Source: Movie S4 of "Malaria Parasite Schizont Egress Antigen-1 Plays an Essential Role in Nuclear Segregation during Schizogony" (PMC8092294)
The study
The authors tag SEA1 and conditionally disrupt its gene in asexual blood stages of the malaria parasite P. falciparum, grown in human red blood cells. The published evidence on SEA1 conflicted: a role in egress (exit of daughter merozoites from the host cell) or in division of parasite nuclei. In the SEA1-HA:loxP line, rapamycin (RAP) activates DiCre recombinase, which removes most of the gene; controls receive DMSO.

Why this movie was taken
It follows one RAP-treated (SEA1-null) schizont, the late multinucleate stage inside a red blood cell, around the expected time of egress. Movie S3 is the DMSO control. Blue is Hoechst, a DNA stain; grey is the transmitted-light image (apparently DIC; not stated for this movie). Single panel. The printed clock runs from 22:05 to 39:15, apparently min:s, which fits about 5 s between distinct frames; its zero point is not stated. Scale bar 5 µm.

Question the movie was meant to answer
What does a schizont without SEA1 do around the time of egress, and where is the DNA signal throughout?

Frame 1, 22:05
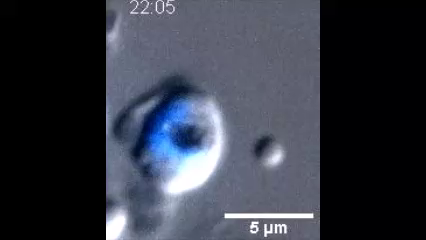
A *P. falciparum* schizont, still enclosed, is held at a late blood stage, with its DNA in a broad mass instead of the separate dots expected of packaged daughter nuclei. Normally the parasite replicates its genome through several rounds of closed nuclear division in shared cytoplasm, then builds roughly 16 to 32 merozoites, each receiving one compact nucleus. Egress follows: from other work, the kinase PKG triggers release of the protease SUB1, the parasitophorous vacuole membrane breaks, then the red cell membrane ruptures and merozoites scatter within seconds.

Removing SEA1 separates two possibilities. An egress factor's loss should leave well-formed merozoites trapped; a nuclear division factor's loss should leave misallocated DNA, whether or not the membranes open.

Here Hoechst curves around one side of a dark central body, probably the digestive vacuole with its hemozoin crystals, around which merozoites normally gather. No individual merozoites can be resolved, though out-of-focus nuclei could also blur together. The smooth, intact outline, about 5 to 6 µm across, argues that rupture has not occurred; the thin flange on one flank is probably host red cell. A separate merozoite-sized particle nearby carries no visible Hoechst, so nothing marks it as a nucleated merozoite.

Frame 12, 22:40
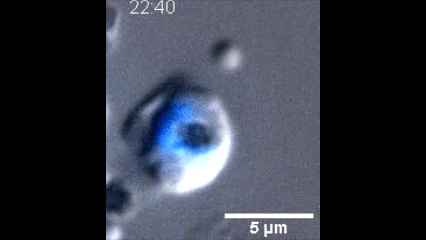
The SEA1-null schizont stays closed through these 35 seconds, with no sign that egress has started. Its outline remains smooth, no merozoites leave, and Hoechst keeps the same broad arc around the central body. An interval this short cannot tell a blocked schizont from one still waiting. In wild-type parasites the final rupture takes only seconds, but the preceding PKG and SUB1 steps take many minutes and could be under way unseen.

The dark core changes texture from frame to frame while staying in place, which probably reflects hemozoin crystals jostling inside a still fluid-filled digestive vacuole, though focus shifts could contribute.

The small free particle wanders about 6 µm, comes close to the schizont's edge and moves off again, going in and out of focus. Brownian motion alone can carry a micrometre-sized body that far. It comes from outside this cell's visible events, does not stick, and still shows no Hoechst, so it is not evidence of release.

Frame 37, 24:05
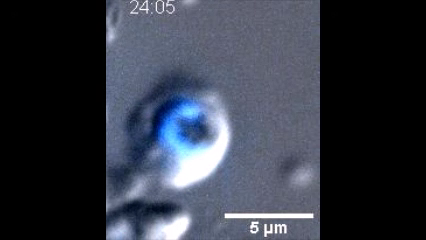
The SEA1-null schizont remains sealed in its host cell, and its DNA stays together as one mass. From 22:55 the upper lobe of Hoechst curls further over the central body, turning the arc into a clearer hook, yet it never breaks into separate nuclear dots. The lobe was already there at 22:05 and its strength hardly changes, so this is DNA seen from a new angle, not DNA being made. The cell shifts by about 0.4 µm at the same moment, as expected if it tilts. The probable digestive vacuole keeps its place within the curve.

The host-cell flange fades over the last half minute. Schizonts are known to round up before egress, but the cell's upper edge blurs too, so a focus change is the simpler explanation.

More than one merozoite-sized body now drifts past, two at once at 23:25, so the earlier track of a single wandering particle may have joined different ones. None shows visible Hoechst or is seen leaving this schizont. Another, larger dark body enters the field at 23:35, also without visible Hoechst; its identity is unclear.

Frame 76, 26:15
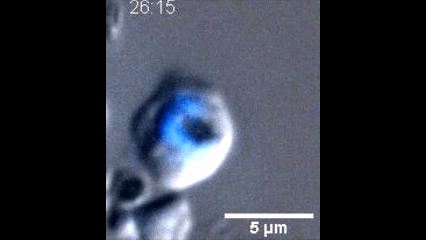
The SEA1-null schizont stays sealed for another two minutes, and its DNA remains one continuous mass curved around the probable digestive vacuole. Hoechst softens slightly in the upper lobe but neither separates into dots nor spreads into the host-cell flange. That persistence weakens the idea that a brief unfavourable tilt was hiding separate nuclei, although overlapping out-of-focus nuclei remain possible.

The host-cell margin is what changes. By 26:15 the flange is sharply outlined again, so its earlier fading was not lasting rounding-up. The outline becomes more angular, with blunt corners, as expected of a flexible, still intact membrane that is tilting or being nudged. In other work the vacuole becomes more spherical, without swelling, before it ruptures [PMC11731718], so an angular cell gives no sign of that step. The dark core also looks more compact and elongated, probably because the hemozoin crystals shifted or the cell tilted.

Neighbouring bodies shift beside its lower end, one almost touching at 25:30, and free particles pass by. None carries clear Hoechst, and none emerges from this schizont.

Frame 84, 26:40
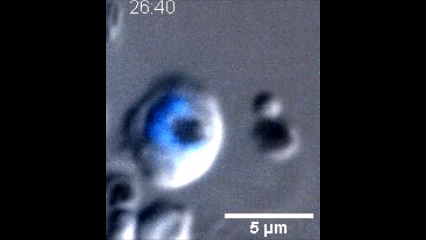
The SEA1-null schizont relaxes into a rounder outline over these 25 seconds but stays sealed. The blunt corners smooth out as the neighbour below loses contact, opening a gap by 26:35, and the schizont shifts about half a micrometre sideways along with the small round body beside it. Release from that contact, plus some tilting, probably explains the rounding. Swelling before rupture could also round the cell, but its overall size barely changes and a softer host-cell flange remains.

The DNA moves with the cell as a single mass around the probable digestive vacuole. Hoechst retreats from part of the upper lobe, making the hook more of a crescent, which fits rotation or refocusing better than nuclear division in so short a time. Separate nuclei are still not resolved.

A small body and a larger one travel together from outside the field, so they are probably attached. Neither shows Hoechst, and neither came from this schizont.

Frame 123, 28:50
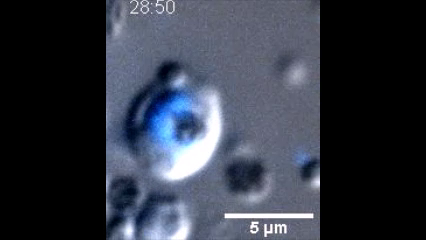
The SEA1-null schizont makes no visible progress toward egress in these two minutes. Its outline and host-cell flange persist, and Hoechst remains one crescent around the probable digestive vacuole, with no separate nuclei resolved. The earlier rounding did not lead to rupture. The vacuole's dark contents keep changing texture, probably from hemozoin motion or slight tilting.

Free bodies repeatedly brush the intact cell: the larger dark body at the lower flank around 27:25, and merozoite-sized ones at the flank and upper edge around 27:50–27:55. Another lies against the upper edge by 28:50. It was not there at 28:30, and the schizont's unchanged size and DNA argue for a drifting arrival, not release.

Hoechst appears outside the schizont for the first time: a faint haze at 28:20, then a small patch at 28:45, with a free body beside it by 28:50. If the two channels are recorded one after the other, a moving body's DNA would appear displaced, so missing Hoechst on earlier drifting particles was weaker evidence than I suggested. Some may be DNA-containing merozoites or debris from another ruptured parasite, whose SEA1 status is unknown. The larger tumbling body is dark and about 2 µm across, much like the hemozoin-bearing residual body that a DMSO schizont leaves in Movie S3, so it is probably one too.

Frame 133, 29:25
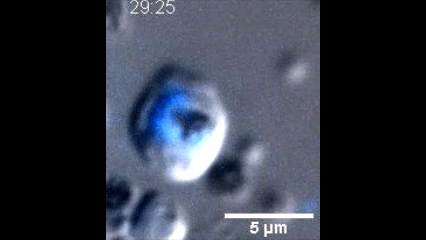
The SEA1-null schizont remains sealed, with no sign of egress. The merozoite-sized body at its upper edge is almost gone by 28:55 while the cell stays intact, which confirms a passing contact. The larger free body then drifts against the lower flank with its small companion, turning from rounded to three-lobed and back. The two are probably attached, and the lobes suggest an irregular remnant or cluster. By 29:25 the schizont has shifted about 0.3 µm and turned angular again, as during the earlier contact, so its flexible host membrane is probably being nudged or tilted. The probable digestive vacuole becomes darker and wedge-shaped, most likely for the same reason.

The DNA remains one crescent without resolved nuclei. Outside, the Hoechst patch stays still while the body beside it moves away, then jumps along behind. Hoechst was therefore probably refreshed less often than the transmitted image, so that body may contain DNA, and small mismatches between the schizont's DNA and vacuole should not be read as nuclear movement.

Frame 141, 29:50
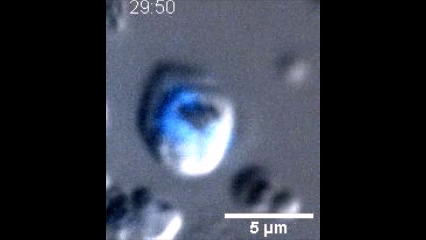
The SEA1-null schizont stays sealed, and the angular shape seen at 29:25 again gives way to a rounder outline without egress. Its width hardly changes as it shifts about half a micrometre, while the larger free body and its small companion pivot at its flank and are clear of it by 29:50. This reversal favours tilting or nudging of a flexible, intact host cell over swelling before rupture.

The probable digestive vacuole broadens into a heart shape, and Hoechst now curls over its upper side, as expected if the cell rolls. From 29:35 a faint Hoechst fringe also lines the far margin, just beyond the bright rim. It hugs the cell and does not spread, so it looks like out-of-focus DNA glow or channel offset, not leakage. That bright rim can mask Hoechst, so my "crescent" may understate how far the DNA wraps around the vacuole. Separate nuclei are still not resolved.

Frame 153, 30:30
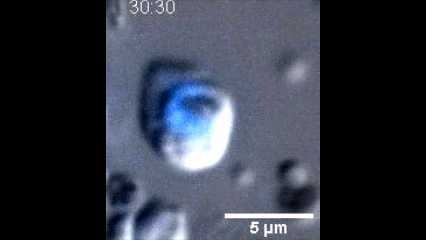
The SEA1-null schizont remains sealed, with no sign of egress. By 30:25 its host-cell margin is angular again, although no free body is touching it. This weakens my suggestion that nudging by neighbours causes the corners; rolling or tilting of an intact, flexible host cell now fits better. The probable digestive vacuole flattens from a heart to a narrow oval at the same time, and Hoechst reaches further over its top, as a changed viewing angle would produce.

The DNA therefore looks more like a partial shell around the vacuole than a one-sided crescent, still with no resolved separate nuclei. The Hoechst fringe on the far margin fades without spreading outward, which argues against leakage.

The larger free body leaves the field with its companion and returns. Faint Hoechst overlies it at 30:25 and stays in place as it moves off by 30:30, supporting slower Hoechst refreshing and suggesting that this body contains a little DNA. It arrived from outside, so it is not this schizont's progeny.

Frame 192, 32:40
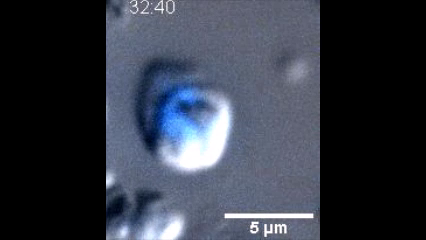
The SEA1-null schizont makes no visible move toward egress in another two minutes, so it has now stayed sealed for more than ten. Its host-cell margin keeps sharp corners until about 31:40, then softens and rounds by 31:55 without swelling. This again fits tilting of an intact, flexible cell better than pressure building before rupture. A body lodged away from the schizont slowly blurs towards 32:40, so a drift in focus adds to the softening.

The dark contents of the probable digestive vacuole change from a narrow oval to a compact clump and then, by 32:40, to two lobes, probably through hemozoin motion and tilt. Hoechst still wraps the vacuole as a partial shell. Its edges become uneven, but no separate nuclei are resolved.

A blurred body crosses the upper edge at 31:10–31:15. A faint arc then wanders along the lower flank from 31:20 to 31:40, moving by a micrometre or more between views while the schizont's outline persists. Both are therefore out-of-focus passers-by, not released merozoites or shed membrane. The larger drifting bodies have left view by 32:40.

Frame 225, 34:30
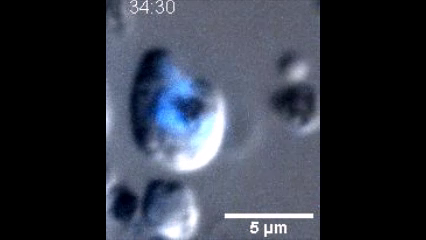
The SEA1-null schizont remains sealed to 34:30, but from 33:20 it shows its interior better. A body lodged well away from it doubles in contrast in the same five seconds and stays sharp, so refocusing explains most of the abrupt change. Rupture of the vacuole membrane also makes internal merozoites easier to see, with a sudden loss of cell contrast [PMC5500368]; the coinciding focus jump means that cannot be claimed here. In this clearer view Hoechst stays one connected hook around the probable digestive vacuole, with a fainter tail toward the upper tip. It has uneven lobes but no set of separate nuclei, which strengthens the case for failed nuclear segregation.

Small pale granules without obvious Hoechst become visible at the DNA-poor lower end. They could be vesicles, or perhaps budding merozoites lacking nuclei, but their identity is unclear.

From about 33:50 the cell narrows toward its upper tip and looks notched beside the vacuole. The new shape persists without any release, so tilting or folding of the host cell is likeliest, although early membrane remodelling cannot be excluded.

A particle already separate at 33:15 carries Hoechst at 33:20, and a Hoechst patch follows it at 33:45 as it drifts off, so it probably contains DNA and came from another parasite. A faint arc between the schizont and the larger free body at 34:25–34:30 keeps moving, as expected of something drifting out of focus.

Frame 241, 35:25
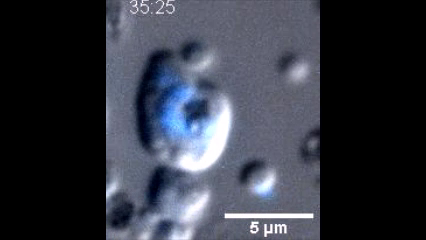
The SEA1-null schizont remains sealed, and its DNA is still one connected mass. Hoechst changes from a lobed hook to a smoother crescent around the probable digestive vacuole, with a fainter tail into the upper tip. No separate nuclei resolve, so small rotations probably reshape the view of a single mass. The pale granules at the DNA-poor lower end hold their places, suggesting they are anchored in the cytoplasm, not drifting past.

A pale smear beside the narrowed tip precedes a merozoite-sized body there by 34:55, without visible Hoechst. It hovers at the notch and separates slightly. I cannot exclude material shed from this cell, but its outline, notch and size persist, and only one body appears, so arrival from another focal plane is likelier than egress.

A particle well away from the schizont carries Hoechst at 35:25, probably DNA from another parasite. The faint arc shifts away from the flank at 34:35 and is gone by 34:40, so it was an out-of-focus passer-by.

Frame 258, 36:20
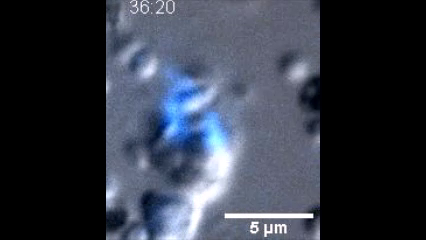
The SEA1-null schizont ruptures abruptly. Its outline is still smooth and closed at 36:15; by 36:20 the boundary has broken into irregular lobes and its contents have spread beyond the former margin. That speed fits egress. No obvious swelling precedes it, and in other work the vacuole rounds up without swelling before it ruptures [PMC11731718]. Nonspecific lysis is not excluded, but egress would mean the membrane-breaking pathway can run without SEA1, probably through PKG and SUB1. The long sealed period therefore looks like waiting, not a permanent block.

Where the DNA has gone cannot be read yet. Hoechst is refreshed only every 25 s, so the layer lying over the broken cell is the one recorded at 36:15. That exposure already differs from the one at 35:50: Hoechst is about 60% brighter over the unobscured part of the cell, fills out toward the upper tip, and reaches just past the flank. It was probably taken just after the transmitted image, as the cell began to open. It shows one large mass and a lobe on the flank, not a set of compact nuclei, and the bright rim may have hidden that lobe before.

Several small bodies lie nearby. Some were already drifting past before rupture, so their origin is uncertain, and this older Hoechst layer says nothing about their DNA.

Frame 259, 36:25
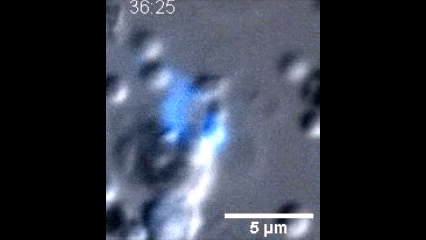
The ruptured SEA1-null schizont keeps coming apart. One flank draws in by roughly 1 µm, while the lower, opposite part spreads into loose dark folds. This is what one would expect as internal pressure is lost and the opened host membrane collapses or curls; curling of the opened red cell membrane is known to help disperse merozoites [PMC11731718]. Particles now separate near the former upper tip, where two merozoite-sized bodies lie in place of one elongated body. They may be released daughters, which would favour egress over simple lysis, but those entering from the field edges were probably drifting already, and one body had hovered at the tip before rupture.

The Hoechst layer has not been refreshed since 36:15, when the outline was still closed. It keeps its shape while the material beneath it moves, so it cannot show where the DNA went, and the gap between its main mass and the flank lobe says nothing about the opened cell. A faint Hoechst spot near the upper bodies belongs to the same old layer, so I cannot call them DNA-free yet.

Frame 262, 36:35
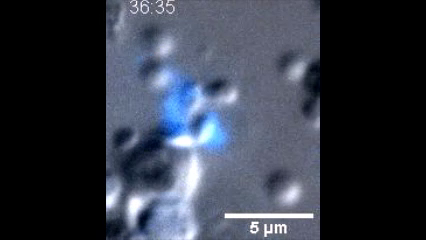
The ruptured SEA1-null schizont is now breaking into discrete pieces, as expected of egress more than of simple lysis. Over these ten seconds the flank pulls in by about another micrometre and pinches to a waist, probably because the opened host membrane is curling or collapsing. Beside the neighbour below, the loose folds draw together into a rounder, dark-edged remnant. Near the former upper tip, an elongated piece becomes a compact, merozoite-sized body and moves slightly outward. A second such body becomes distinct in the notch beside it. Both arise within the cell's former bounds, so they are better candidates for released daughters than the particles drifting in.

Hoechst still shows where the DNA lay at 36:15, as the cell began to open. By 36:30 its flank lobe lies largely over empty medium because the cell edge has retracted from beneath it. Whether the remnant or the new bodies hold DNA must await a refreshed exposure.

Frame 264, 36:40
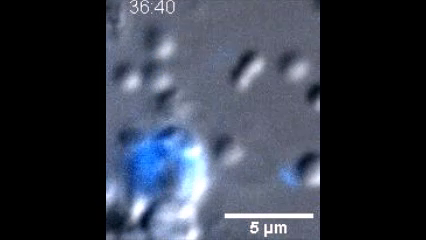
The opened SEA1-null schizont sheds small bodies but keeps most of its DNA behind. Hoechst has now refreshed: it forms one connected horseshoe nearly 4 µm wide around a dark centre, probably the digestive vacuole, and sits on the dark-edged remnant. The DNA has therefore moved about 3.5 µm with the remnant since 36:15; sudden sideways displacement is also described in other rupturing schizonts [PMC5500368]. Merozoite-sized bodies stand apart around it in clear medium, and most show no Hoechst above background. Some had drifted in earlier, but those separating from the former upper tip and notch are probably daughters, perhaps released without nuclei.

Missing Hoechst on a single body is weak evidence, because many released merozoites in the DMSO control (Movie S3) also lack it in one exposure. The DNA left behind is stronger: in that control several small Hoechst points are dispersed 25 s after rupture began. This contrast fits egress proceeding without SEA1 while nuclear DNA fails to be divided among merozoites.

The exception is a patch beside one distant body, close to where a body lay at 36:35. It holds roughly one-twentieth of the remnant's signal, about what a single nucleus would carry, so a little DNA travels with some particle of unknown origin.

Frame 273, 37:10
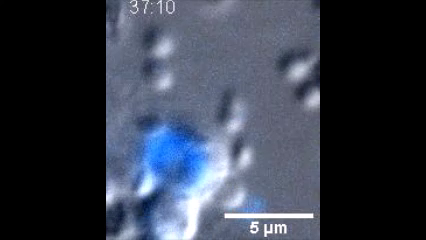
The opened SEA1-null schizont goes on shedding small bodies while its DNA stays behind as one mass. A spike appears on the remnant's edge at 36:50, a merozoite-sized body sits there by 36:55, and it is off the edge by 37:00. This looks like a late daughter detaching, though a passing body touching the edge is possible.

Hoechst refreshes again at 37:05, 25 seconds after 36:40, giving an independent look. The DNA remains a single compact mass about 3.5 to 4 µm across, and most surrounding bodies again lack clear Hoechst. Two exposures agree that little DNA leaves the remnant. They do not prove each body anucleate, since many DMSO merozoites in Movie S3 also show no Hoechst once they move.

One separate Hoechst patch has moved with the refresh and overlaps a body below, so at least one particle probably carries DNA; its origin remains unknown. By 37:10 the remnant's edge extends about 1 µm beyond the Hoechst, perhaps as DNA-poor residual cytoplasm or collapsed membrane, although some offset comes from the older Hoechst layer.

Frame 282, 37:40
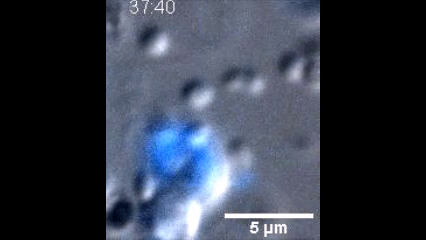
The opened SEA1-null schizont keeps its DNA in the remnant while the small bodies around it drift apart. A third Hoechst update since rupture, at 37:30, shows one connected, uneven horseshoe around a dark centre, probably the digestive vacuole. The DNA now reaches the remnant's bright rim, so the margin I called DNA-poor at 37:10 was mostly offset from the older Hoechst layer. From about 37:20 a bright spot stays in the upper part of the DNA mass. It is also bright in transmitted light, so it may be an attached or trapped body and should not be read as a separated nucleus.

One merozoite-sized body drifts about 2 µm without clear Hoechst, and another hovers at the remnant's flank, perhaps tethered by membrane. The exception recurs: at 37:30 the Hoechst patch overlies the edge of a passing body, which then leaves it behind. That particle probably carries DNA, but its origin remains unknown.

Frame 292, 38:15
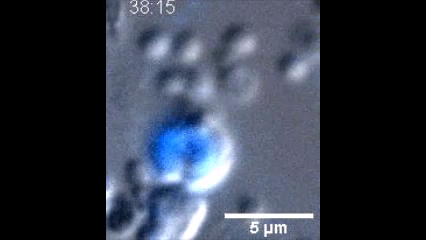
The opened SEA1-null parasite keeps its DNA in one remnant while small bodies disperse around it. Hoechst updates once here, at 37:55, as one connected mass about 3.6 µm wide that has not scattered into nuclei. The transmitted image goes on changing beneath that fixed layer. The remnant's lower edge becomes rounded and parts from the neighbour by 38:15, probably as residual membrane relaxes or the remnant rolls. Its dark centre shrinks and a cleft appears below, more likely a changed view of the digestive vacuole than DNA dividing, which this older Hoechst layer could not show anyway.

The bright spot over the DNA fades, returns, reaches the upper rim by 38:05 and is gone from the mass by 38:15, supporting a loose surface body or fold, not a nucleus.

Several merozoite-sized bodies now gather above the remnant without clear Hoechst, though some drifted in. A paler ring nearly 2 µm across may be a vesicle or defocused particle. The separate Hoechst patch disappears at 37:55, after its likely carrier moves off, so it was a passing particle, not DNA leaving steadily.

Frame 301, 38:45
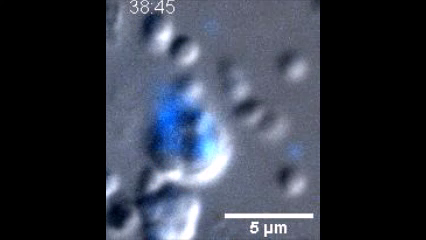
The SEA1-null remnant keeps nearly all of its DNA while bodies disperse, but it abruptly changes shape. Through 38:40 Hoechst remains a horseshoe, and the dark centre that had shrunk at 38:15 returns by 38:25, supporting a changing view of the digestive vacuole. By 38:45 Hoechst has two unequal limbs flanking an elongated dark core, the larger reaching about 1.5 µm further up, to a body that had hovered there since about 38:30. The transmitted outline tapers the same way, so the remnant probably rolled or stretched as residual membrane relaxed. Nuclear division would not act this fast, and weaker Hoechst still joins the limbs, so this is one mass stretched around the vacuole. Whether the upper body is tethered or contains DNA is unresolved.

Two faint Hoechst patches lie among the free bodies, so some may carry DNA; their origin is unknown. Most still show none. The pale ring dissolves into a hazy band and vanishes by 38:35, so it was probably defocused material or membrane rather than a stable vesicle.

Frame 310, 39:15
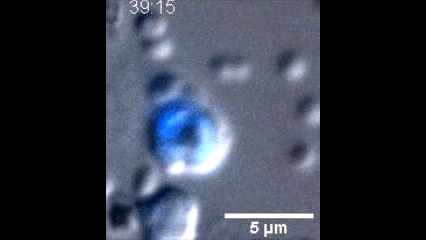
The SEA1-null remnant keeps its DNA together to the end of the movie. Once Hoechst refreshes, by 39:10, it forms a compact ring about 3.2 µm across around the dark core, probably the digestive vacuole, and no longer extends toward the upper body. The two limbs at 38:45 were therefore one mass seen from another angle or smeared by movement, not dividing DNA. The upper body stays at the remnant's edge throughout with little or no clear Hoechst, so it may be a merozoite without a nucleus, perhaps tethered by membrane.

Other merozoite-sized bodies keep drifting. Both faint Hoechst patches are gone by 39:10, so a few DNA-bearing particles of unknown origin remain possible.

Overall, this schizont ruptured after a long wait, released small bodies and left most of its DNA in one remnant. In the DMSO control (Movie S3) separate nuclei surround the vacuole before rupture, and within about a minute the small dark residual body carries no clear Hoechst. The contrast argues against SEA1 being essential for egress and for a role in nuclear division or segregation. That the released bodies lack nuclei is likely for some but not shown for each, and this is one cell.

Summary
A *P. falciparum* schizont normally divides its nuclei in shared cytoplasm, packages one into each merozoite, then opens the vacuole and red cell membranes to release them. In other work, PKG and SUB1 drive that release. This SEA1-null schizont stayed closed from 22:05 to 36:15. Its Hoechst signal formed one connected hook or crescent around a dark body, probably the hemozoin-filled digestive vacuole. Changes in its outline reversed or persisted without release, so tilting or refocusing probably explains most of them; the sudden clarity at 33:20 was a focus jump. Between 36:15 and 36:20 the cell ruptured. Hoechst is refreshed only every 25 seconds, so until 36:35 it still showed the DNA as it lay at 36:15. The next exposure, at 36:40, put it in a rounded remnant about 3.5 µm away, as one mass nearly 4 µm wide. Merozoite-sized bodies stood apart, mostly without visible Hoechst. Every later exposure, from 37:05 to 39:10, showed the same single mass, ending as a compact ring. The membranes therefore opened, but the DNA was probably never divided among daughters.

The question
The movie answers clearly for this cell's behaviour and only partly for SEA1's function. The SEA1-null schizont ruptures (36:15–36:20) and sheds bodies, which argues against an essential role in egress. Its DNA is one connected mass before rupture (22:05, 28:45, 34:10) and stays with the remnant afterward (36:40, 39:10), as expected if nuclear division or segregation fails. The DMSO schizont of Movie S3 behaves differently: separate Hoechst spots ring its vacuole, rupture scatters DNA points (24:10), and the small dark residual body carries no clear Hoechst by 24:35. In Movie S2, RAP-treated schizonts also rupture but leave large remnants with few free merozoites. Several limits remain: one cell with Hoechst per condition, one focal plane, and free particles present before rupture, so not every body is a proven daughter. Many released control merozoites also show no Hoechst, so its absence on a given body is weak evidence; the DNA left in the remnant is the stronger result. One free body near a Hoechst patch (36:40) probably carries DNA. The movie cannot separate failed nuclear division from later missegregation.

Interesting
1. Merozoite-sized bodies largely lack Hoechst after 36:40, and pale granules occupied the DNA-poor end at 34:30. Budding may continue without nuclear segregation, and the granules may have been forming daughters. Loss of the kinetochore protein NDC80 gives a precedent: merozoites form without nuclei and the schizonts still egress; the same paper cites 20% anucleate merozoites in SEA1-deficient schizonts [PMC11237077]. I am moderately confident about the first and unsure about the second. Tests: label merozoite plasma membrane and apical organelles together with DNA, use electron microscopy, and assay invasion.

2. The DNA wraps the probable digestive vacuole before and after rupture, with two or three brighter lobes inside it. It could be one enlarged polyploid nucleus or a few clumped large nuclei, retained like a residual body. Its retention is fairly certain, its structure unknown. Tests: expansion microscopy of nuclear envelope, spindles and centriolar plaques, with DNA content measurement.

3. A body stayed at the remnant's edge through 39:15, and the remnant is much larger than the control's residual body. Nuclear failure might leave daughters tethered or unfinished on a large undivided remainder. Confidence is low for the tethering, because drift could mimic it. Rupture without obvious swelling needs no special explanation, since normal vacuole rounding-up is reported to occur without swelling [PMC11731718]. Tests: 3D imaging of many cells beside DMSO controls with vacuole and red cell membrane markers, and PKG inhibition to confirm regulated egress.

